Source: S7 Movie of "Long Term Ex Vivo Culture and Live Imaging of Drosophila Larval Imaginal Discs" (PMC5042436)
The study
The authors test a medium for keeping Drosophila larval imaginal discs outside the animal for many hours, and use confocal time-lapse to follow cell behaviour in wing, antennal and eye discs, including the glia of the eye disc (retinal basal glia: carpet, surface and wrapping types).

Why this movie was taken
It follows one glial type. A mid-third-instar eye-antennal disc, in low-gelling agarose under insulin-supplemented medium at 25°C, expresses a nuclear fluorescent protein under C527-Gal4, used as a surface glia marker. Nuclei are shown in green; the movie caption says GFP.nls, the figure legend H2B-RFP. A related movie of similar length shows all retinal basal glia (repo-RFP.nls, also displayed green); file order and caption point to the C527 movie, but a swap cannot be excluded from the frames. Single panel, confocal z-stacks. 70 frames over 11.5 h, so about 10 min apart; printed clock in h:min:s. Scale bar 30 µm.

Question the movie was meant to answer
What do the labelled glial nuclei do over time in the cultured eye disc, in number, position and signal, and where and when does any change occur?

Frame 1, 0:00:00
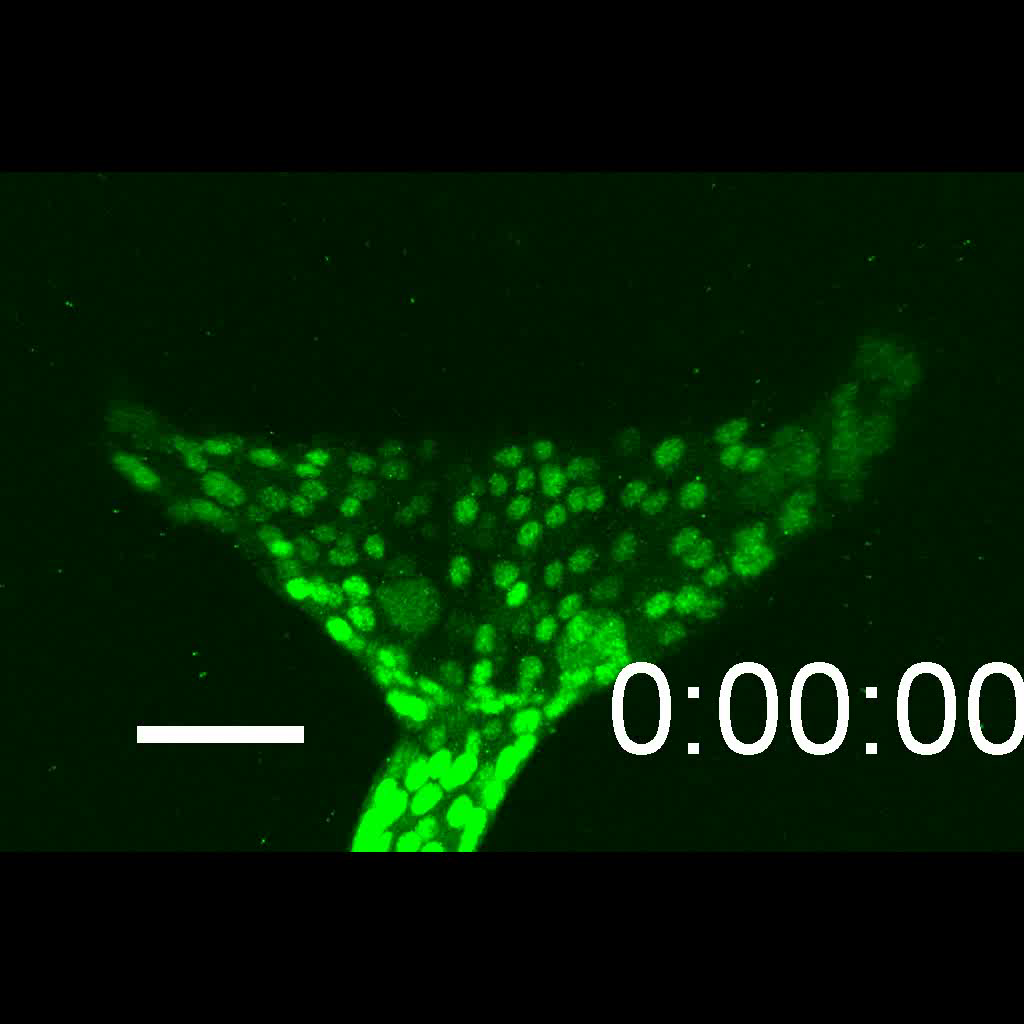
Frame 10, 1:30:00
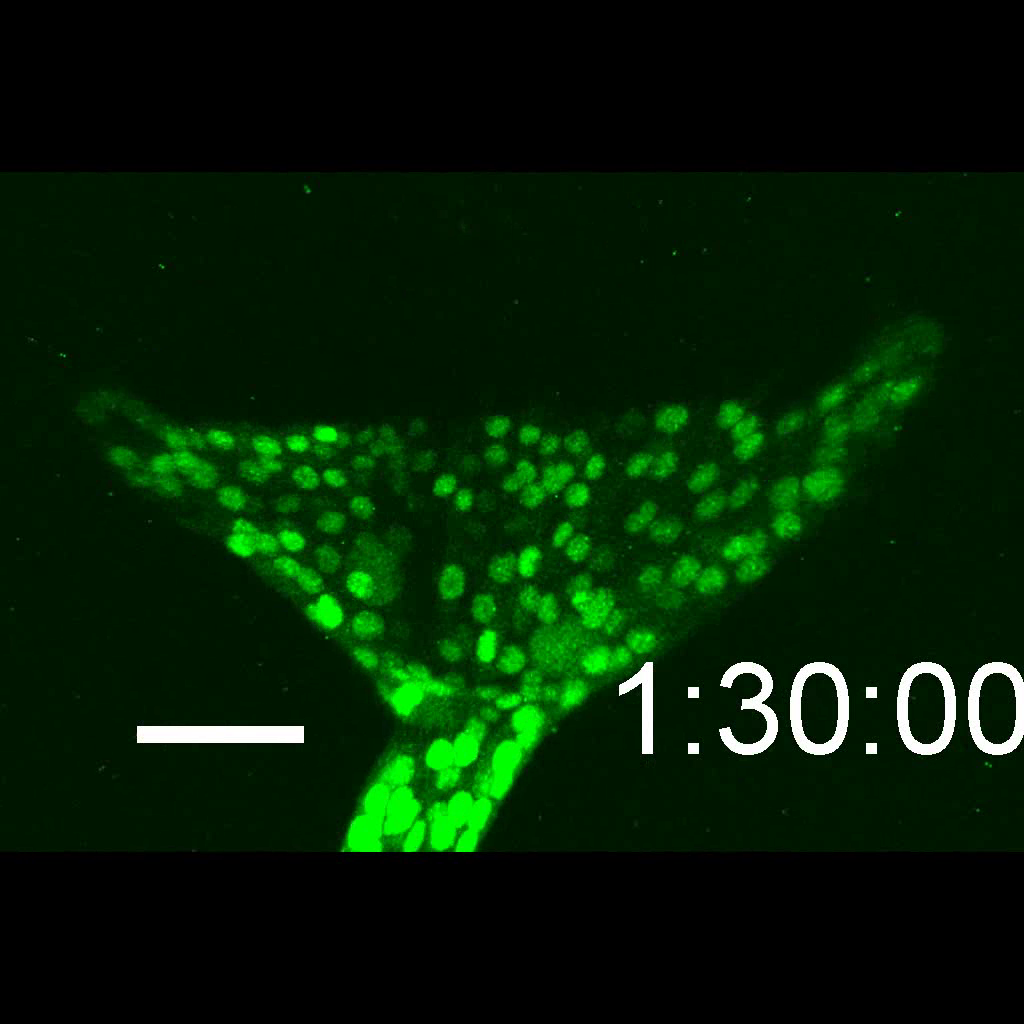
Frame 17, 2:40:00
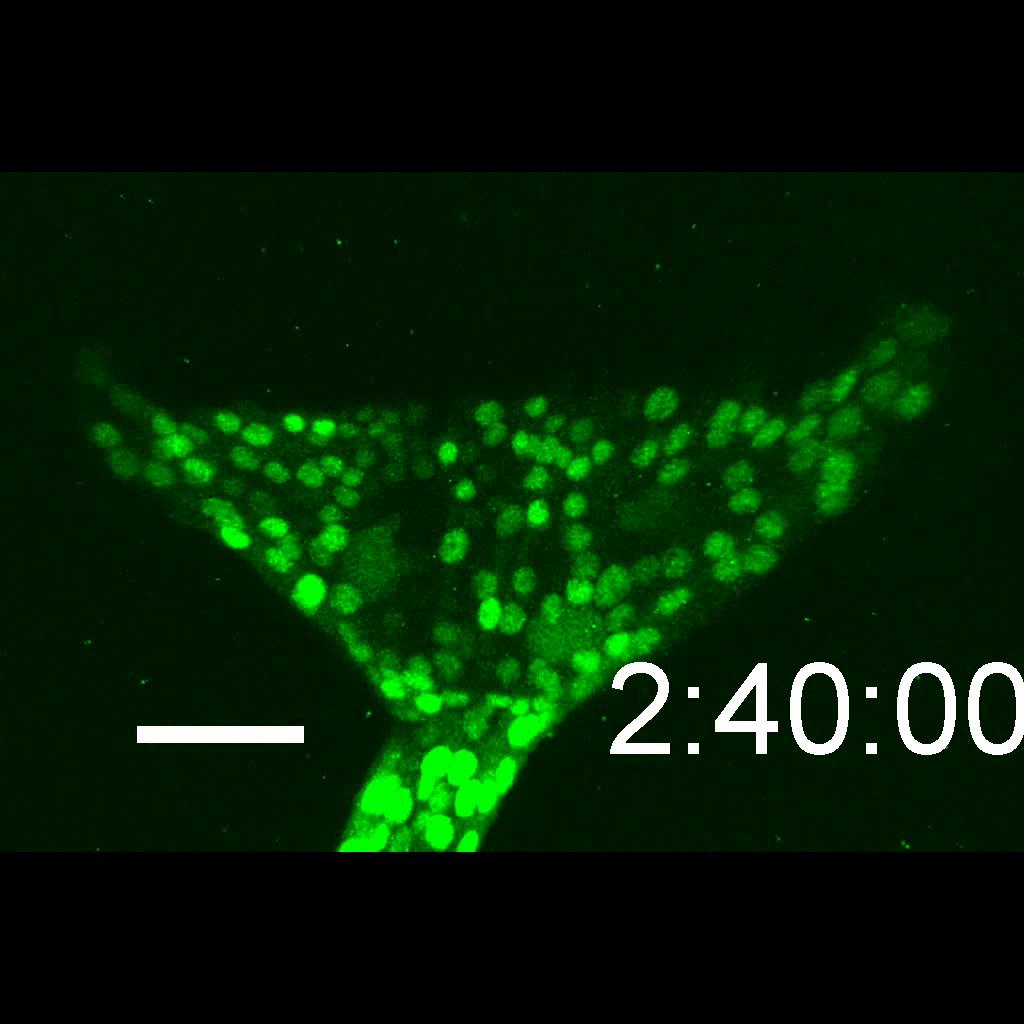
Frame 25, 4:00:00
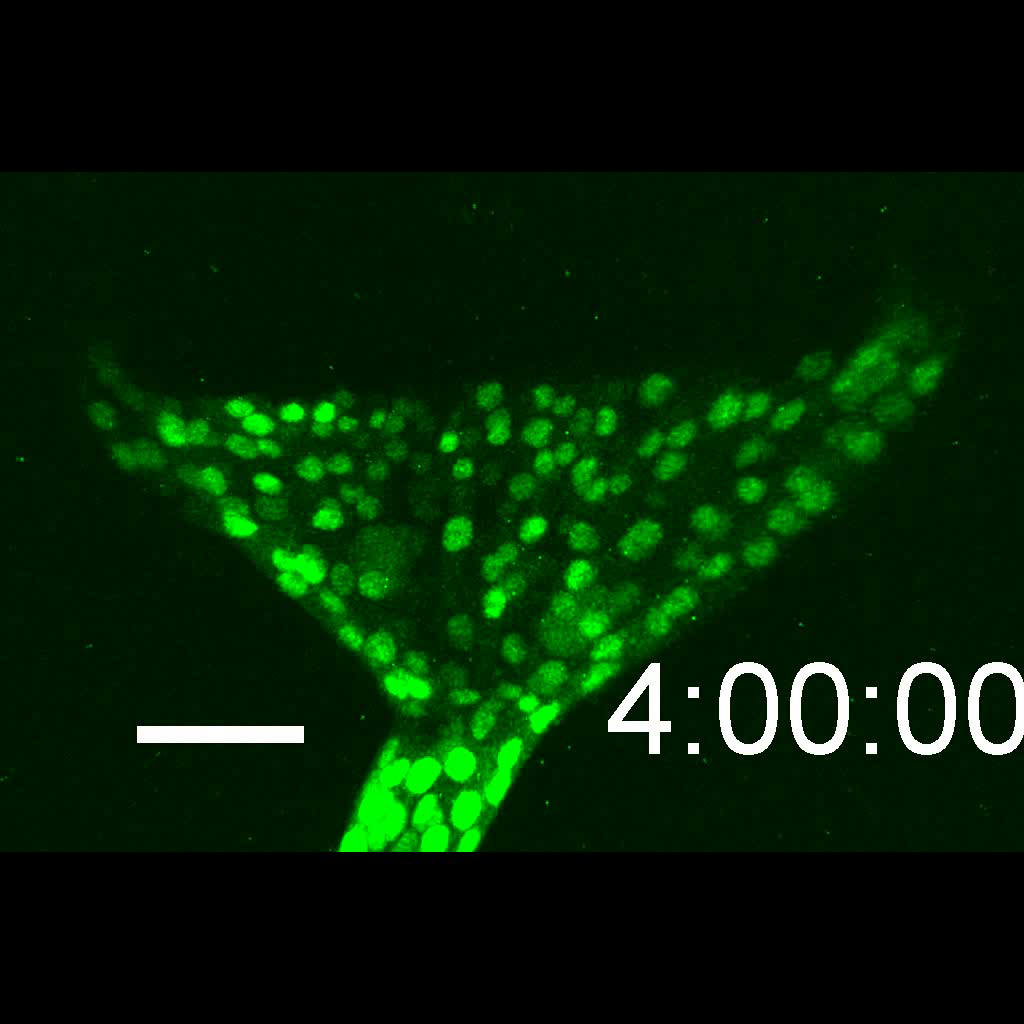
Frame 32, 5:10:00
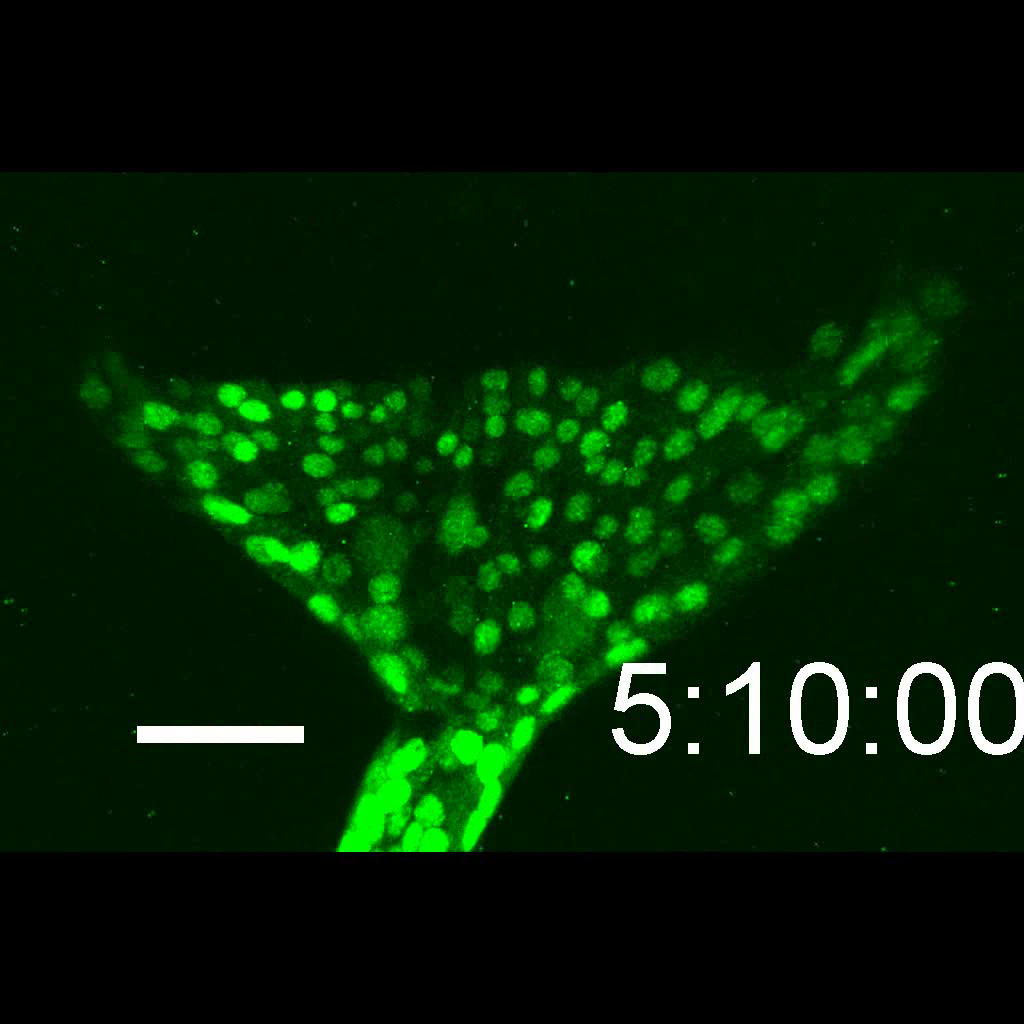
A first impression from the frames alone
The two carpet nuclei relocate independently of each other and of the migrating front. Seen: the short-arm carpet nucleus makes most of its outward move by 1:30. The long-arm one first shifts toward the midline, stays nearly still for hours, then moves outward between about 7:00 and 10:00, when the front has almost stopped. Established: carpet cells form large paired sheets on which surface glia migrate. Inference: nuclear position inside the giant cell is not a passive readout of sheet spreading. The nucleus may be moved by the cytoskeleton, pushed by crowding small glia, or released by local adhesion changes.

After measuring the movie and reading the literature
Giant glial nuclei move at separate times
In three cultured fly eye discs the two giant carpet glia nuclei moved at different times, and in one of the six nuclei followed the nucleus slid about 41 micrometres back towards the stalk while the front of the cell sheet advanced.

Two carpet glia cover the base of each larval eye disc, each with one giant nucleus. The first reader saw these nuclei move at different times in S7. That is there, and it recurs; its cause is untested. No retinal fiducials, 3D data, uncultured control or perturbation exist in these files.

S6 (repo-nRFP) proved to be the S7 disc in another channel: nuclear patterns register with one scale and only at the same frame. Tracked there, the short-arm nucleus moves 8.6 um by 1.5 h and nearly stops; its neighbours move under 2 um. The long-arm nucleus goes about 5 um toward the midline, creeps, then moves 8.6 um outward at 7-10 h. Against a wide reading, neighbours of both nuclei travel about as far anteriorly over the whole movie; only the timing and the late lateral shift (7.3 against about 1.4 um) exceed local motion. Tissue movement or crowding may contribute. The front, by a crude measure, was flat after about 2.5 h.

Two other discs add to this, giving staggered nuclei in 3 of 3. In S11, with one cell photoconverted, the left nucleus moves about 28 um anteriorly at 2.4-7.1 h and the right one about 19 um at 13.1-15.5 h. Known entry from the stalk may account for these moves, though not for their stagger; the late cell was also the laser-treated one. In S10, 1 of 6 nuclei followed overall, the right nucleus runs 41 um back along the posterior margin to the stalk mouth at 1.25-5 h. Neighbours move about 2 um, it elongates as it goes, and the front advances about 10-13 um in that time. Against: the measured sheet tip moves inward 7-8 um, possibly from bleaching, so partial retraction is not excluded. It is one event in culture.

So passive readout of spreading is contradicted in one disc; motors, pushing and adhesion remain untested.

The source paper says, of this very disc, that carpet nuclei 'do not undergo extensive movement'; net moves are about 12 um each. It does not discuss nuclei in S10 or S11. The nearest paper opened, PMC5796731, describes entry through the stalk and then nuclei flanking it. Seven searches found no staggered or backward movement; two founding papers could not be read.

Side result: the paper's all-glia and C527 division rates come from one disc and are not independent.

Next: repeat S10-type imaging in several discs in 3D with retinal fiducials, then remove LINC-complex or dynein function in carpet cells only.

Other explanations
1. Tissue deformation or drift: unlikely for S10 (41 um against about 2-4 um for neighbours and patches; about 5%) and S11 (no neighbour tracks; about 15%); for S6/S7 it explains the slow anterior creep and perhaps a third of the whole effect. 2. Crowding by small glia: not excluded in S6/S7 (about 25%); unlikely in S10, where neighbours do not flow with the nucleus. 3. Known entry of carpet nuclei from the stalk in late L2/early L3 (PMC5796731): likely explains most of S11's anterior moves, and leaves only their staggering; it does not explain the S10 return. 4. Culture stress, phototoxicity or marker expression: about 30% for the S10 return, which is one event; in S11 the laser-converted cell is the late one. 5. Rolling or a depth change seen in projection: cannot produce 41 um but could add to the S6/S7 moves. 6. Retraction of part of the S10 cell taking its nucleus along: about 20%; the inward tip trace favours it, the anterior advance and still-green margin oppose it.

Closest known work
Nearest: PMC5796731 (passages opened). Fixed discs; carpet nuclei pass through the stalk in late L2/early L3, then stay posterior flanking the stalk, never in the midline in wild type; its introduction gives a pupal return through the stalk. Same: stalk-to-disc entry. Left as new: staggered timing of the two nuclei (3 of 3 discs) and one backward run in L3. PMC6449730 (passages opened): nuclei remain bilateral at the posterior margin while membrane extends; cites the source movies for protrusions only. PMC7595039 (passages opened): lineage; its live imaging concerns surface-to-wrapping change. PMC11153769, PMC8891220: search abstracts only. Choi and Benzer 1994 and Silies 2007 seen only as cited, not read.

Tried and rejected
Tracking of dim nuclei in S7 drifted onto small nuclei and was discarded. First S6 seeds were wrong and redone. Checks returned nothing, 28 crashed. S6 as a replicate: rejected, same disc. S4 photoreceptors as tissue fiducials: seen by eye only, other disc, not quantified. The S10 left nucleus merges with small nuclei, its trace is not relied on. The earlier figure of 47 um for the S11 left nucleus is withdrawn: it started from a suspect point at 1.6 h (area drop); from time 0 the anterior move is about 38 um raw or 32 um bead-corrected by 10.7 h. S11's bead shifts about 13 um sideways, so lateral values there differ raw versus corrected. Velocity independence was tested in one disc, without a null.

